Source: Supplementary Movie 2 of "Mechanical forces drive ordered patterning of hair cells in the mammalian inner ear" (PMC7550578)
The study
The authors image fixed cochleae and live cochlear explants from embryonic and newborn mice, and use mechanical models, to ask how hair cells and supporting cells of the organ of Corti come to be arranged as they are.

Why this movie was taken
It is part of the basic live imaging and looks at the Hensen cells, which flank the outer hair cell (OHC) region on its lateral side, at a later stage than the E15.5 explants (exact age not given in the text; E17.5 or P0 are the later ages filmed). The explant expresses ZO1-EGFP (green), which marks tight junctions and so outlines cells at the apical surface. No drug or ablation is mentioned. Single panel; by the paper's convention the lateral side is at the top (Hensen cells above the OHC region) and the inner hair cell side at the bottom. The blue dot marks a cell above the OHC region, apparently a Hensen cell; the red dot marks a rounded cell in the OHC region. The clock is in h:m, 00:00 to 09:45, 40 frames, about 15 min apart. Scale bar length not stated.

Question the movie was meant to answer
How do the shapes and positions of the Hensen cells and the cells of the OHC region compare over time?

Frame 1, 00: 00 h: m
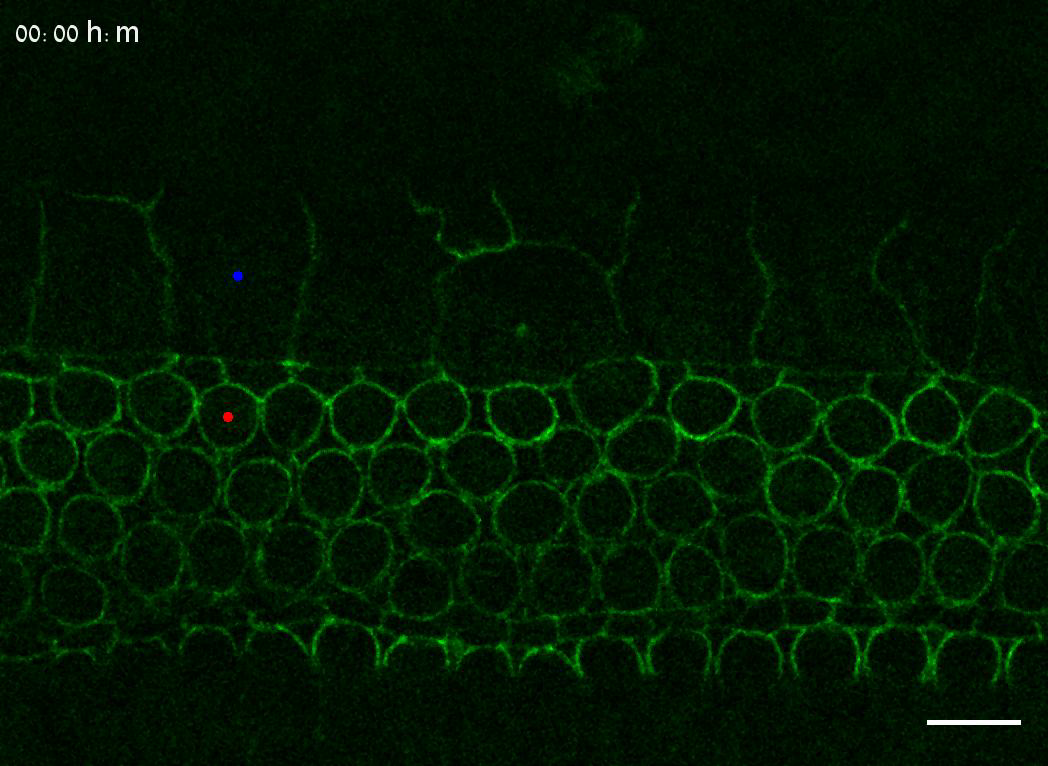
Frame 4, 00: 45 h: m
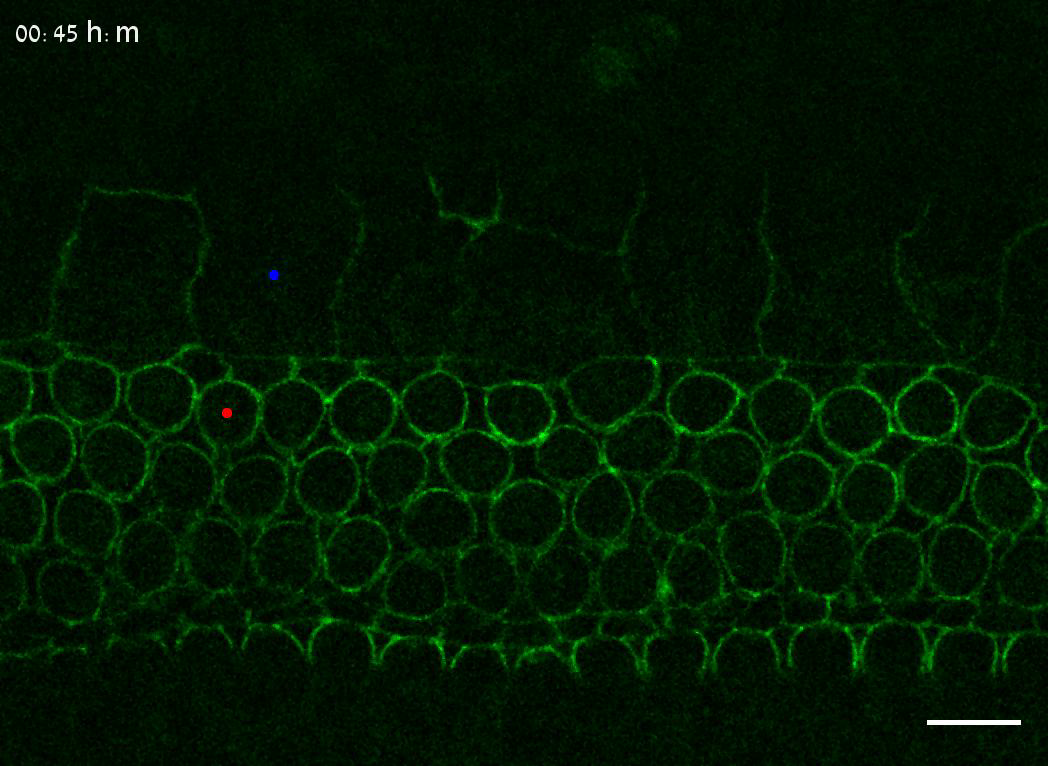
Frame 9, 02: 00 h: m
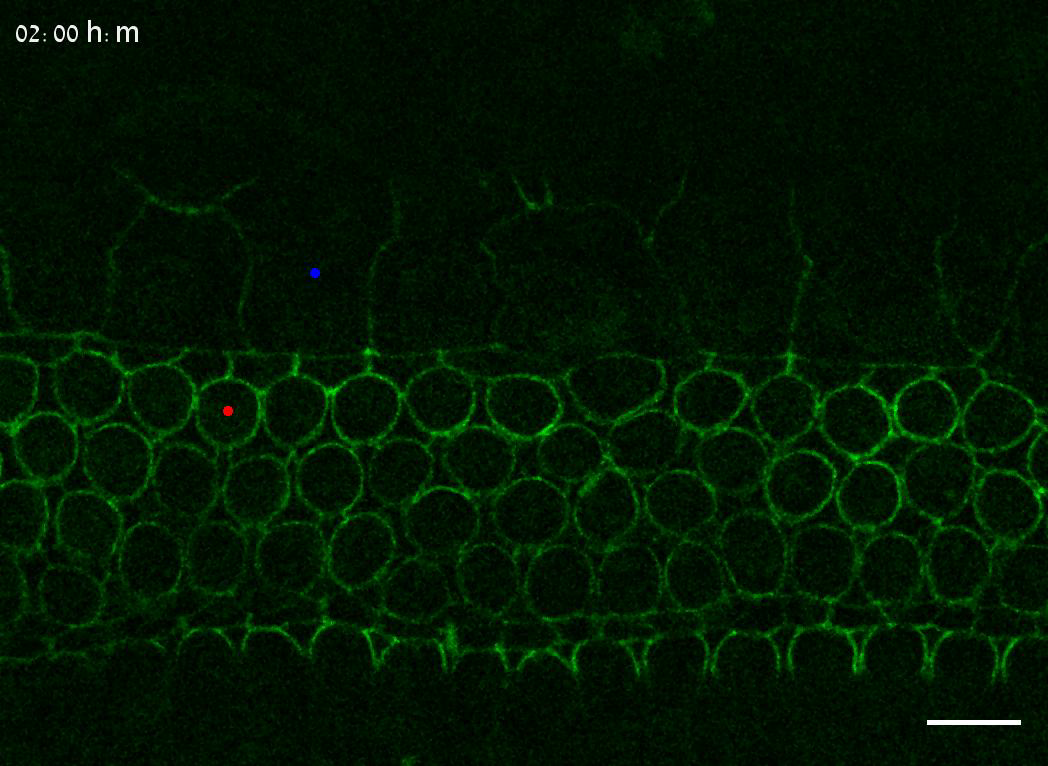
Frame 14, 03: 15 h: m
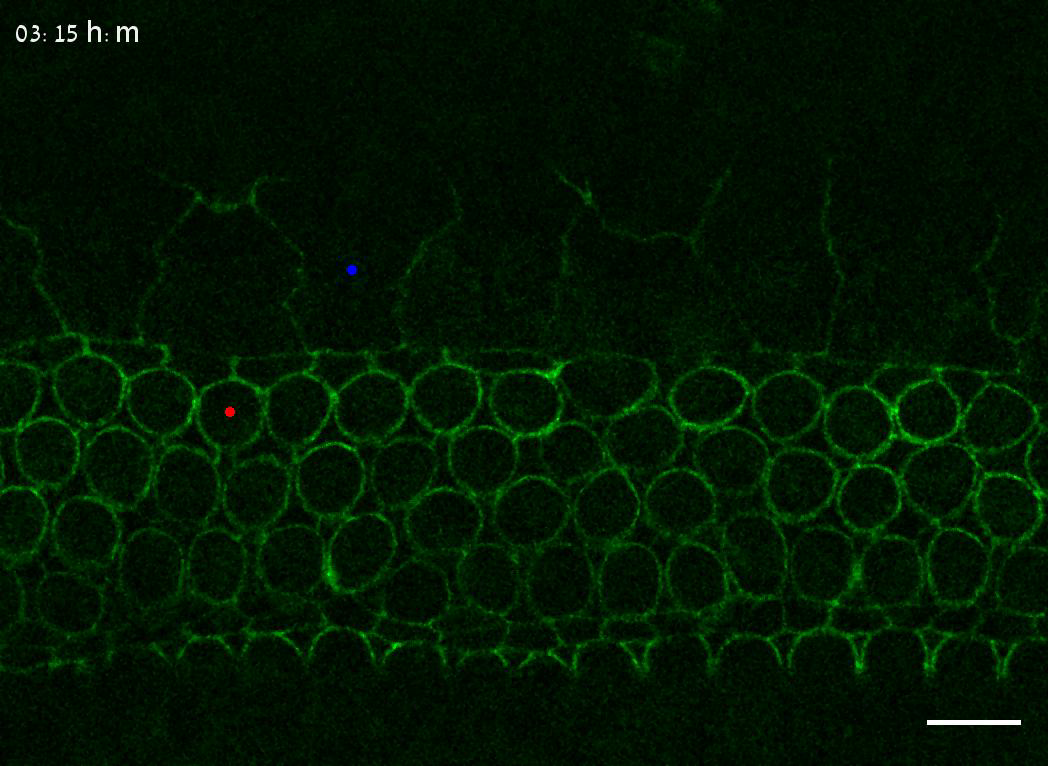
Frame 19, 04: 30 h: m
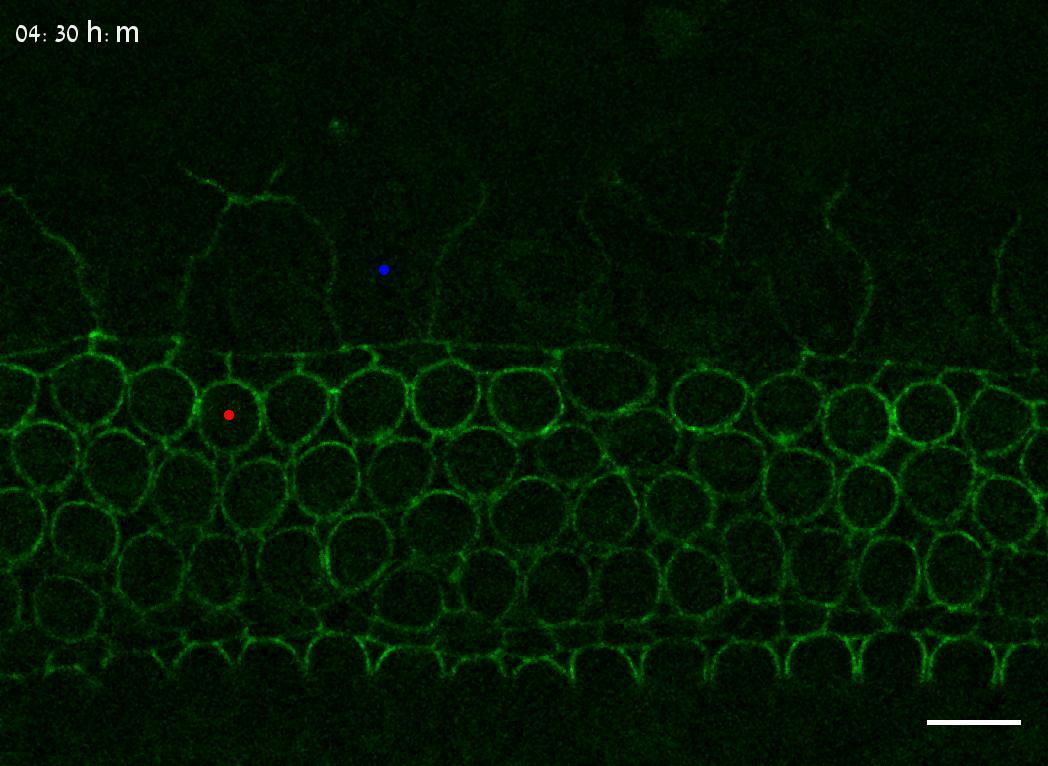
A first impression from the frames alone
Brief ZO1-EGFP flashes recur at the same supporting-cell positions. Elongated bright patches appear between hair cells, mostly for a single 15-minute frame, then vanish. Some sites seem to repeat: beside the oblique oval hair cell in frames 3, 7 and 14; between two innermost-row hair cells in frames 5, 7 and 22; near the pillar border in frames 9 and 23; and farther along in frames 2 and 4. The notes do not explain them. Freely drifting debris should not favour fixed contacts. In other epithelia, transient Rho activation repairs stretched tight junctions and reinforces ZO1, and this organ is slowly widening, so junction repair in supporting cells is one speculative reading. Alternatives are autofluorescent vesicles, apical protrusions passing through focus, or motile particles caught in grooves between cells.

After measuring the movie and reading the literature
Brief glowing patches between hair cells
In living embryonic mouse inner-ear tissue carrying a glowing tight-junction protein, fuzzy bright patches a few micrometres long appear in the gaps between hair cells for a single 15-minute frame, but the flattened images cannot show what they are, and favoured gaps are not proven.

Two things should be said first. That particular gaps are favoured did not survive an objective test, and the depth of the patches cannot be tested, because only flattened images are available.

In the late embryonic organ of Corti, outer hair cells are separated by thin supporting-cell surfaces. The first reader saw brief bright patches there. The patches are real. A detector comparing each frame with its neighbours found 53 bright events in 40 frames and no dark ones. Signal at these sites rises about 2.3-fold, and in only 2 of 53 and 3 of 53 events does it stay above half height in the frame before or after. In the innermost hair-cell row, 27 of 29 events lie in the middle half between neighbouring hair-cell centres, where half would be expected. Elongated patches mostly follow the mediolateral axis, 24 of 31.

Do they return to chosen places? Five of 14 gaps flash three or more times and three never do, but 27 flashes spread evenly at random would look as uneven about one time in ten (p=0.096). The same kind of patch is plain by eye in Movie 5, also E17.5. Movie 14 before drug shows bright clumps. The E15.5 movies could not serve as controls.

Junction repair is not supported. Neither the length nor the width of the gap rose before 21 testable flashes more than by chance (p=0.61 and 0.80), by a measure that detects an imposed 4% stretch, although small changes could be missed. The patches fill areas, some cross outlines, and 2 of 16 inspected lie over hair cells. Junctions are no brighter afterwards. Frog repair events reviewed in PMC8305272 last about 5 minutes, too short for these frames.

Each frame is a maximum projection of 15-30 slices, and supporting-cell processes run deep between the hair cells. A bright body passing above or below the junctions would look like this, and one wandering body is seen in frames 22-26. I favour, at about 55%, a mobile green body in or on these narrow processes. Debris, about 17%, and true gathering of ZO1 by supporting cells, about 20%, remain open. All three are inference.

The paper uses this movie for Hensen-cell sliding; the text, figures and supplements read do not mention patches. Searches found no report. The raw stacks would settle depth.

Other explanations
1. Junction repair by Rho activity (about 5%). Tests came out against it: mediolateral length across the gap did not rise before flashes beyond chance (n=21, median +0.23 px, 15 of 21 up, p=0.61), nor did gap width (median -0.10 px, 9 of 21 up, p=0.80). The measure does detect an imposed 4% stretch (2.15 px and 1.08 px), though frame-to-frame scatter is 1.2 and 0.6 px, so a small change could be missed. No lasting brightening; patches are not line-shaped. For: a median after-minus-before length of +1.25 px was seen, but with no matched chance test and a general upward trend in the null, so not interpretable. Events of about 5 min are not resolved at 15 min.
2. True brief gathering of ZO1-EGFP over a supporting cell's apical surface, from contraction or calcium activity (about 20%). For: 27 of 29 in gaps, shapes often match the narrow surface, similar patches in Movie 5. Against: border-crossing patches, 2 of 16 over hair cells, favoured gaps p=0.096; no reporter.
3. Debris or autofluorescent particles in grooves or medium (about 17%). For: wandering body frames 22-26; clumps in Movie 14; gap-to-gap spread compatible with chance. Against: 24 of 31 elongated events follow the tissue axis, which grooves could also impose.
4. Noise, compression, splice or drift (about 3%). Against: 0 dark against 53 bright, no repeated frames.

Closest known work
PMC8305272 (opened, passages; review) is the nearest opened paper: in frog gastrulae, junction elongation dilutes ZO-1 and occludin, leaks open for no more than 5 min, and RhoA-driven contraction repairs them. Same: brief local events involving ZO-1 at cell contacts. Differs: loss then repair along a junction, against a broad 2.3-fold brightening here with no lengthening detected beforehand. The original Rho flare paper was not found or opened.
PMC7550578 (source, opened): same tissue and reporter, does not mention patches in the parts read.
PMC4566076 and PMC13274614 (openings in search results only, not opened): nerve-fibre retraction from the OHC region, and live imaging of supporting cells after Notch inhibition; leads only.
Left as new: the description of brief area-filling ZO1-EGFP patches between OHCs at E17.5, in this movie and similarly in Movie 5; no cause is left as new. Searches in checks found no report, but they match titles and abstracts only.

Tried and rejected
Favoured gaps: eye-placed gaps gave p=0.048 and 0.019, objective gaps 0.096, so the claim is withdrawn. Hair-cell masks by watershed (9 of 42 events inside) and circle fitting (5 of 42, p=0.09) were both poor and did not establish gap preference; it rests on the 27 of 29 test for the innermost row only. Lengthening or widening before flashes: none beyond chance. Automatic counts elsewhere: Movie 5 gave 149 bright and 6 dark, inflated by drift of up to 93 px, a moving bar and dots; Movie 1 gave 1001 bright and 40 dark, mostly junction motion; Movie 14 before drug gave 36 and 0 over 13 frames, not sorted by type. Blebbistatin effect not tested, as the tissue moves and flattens.

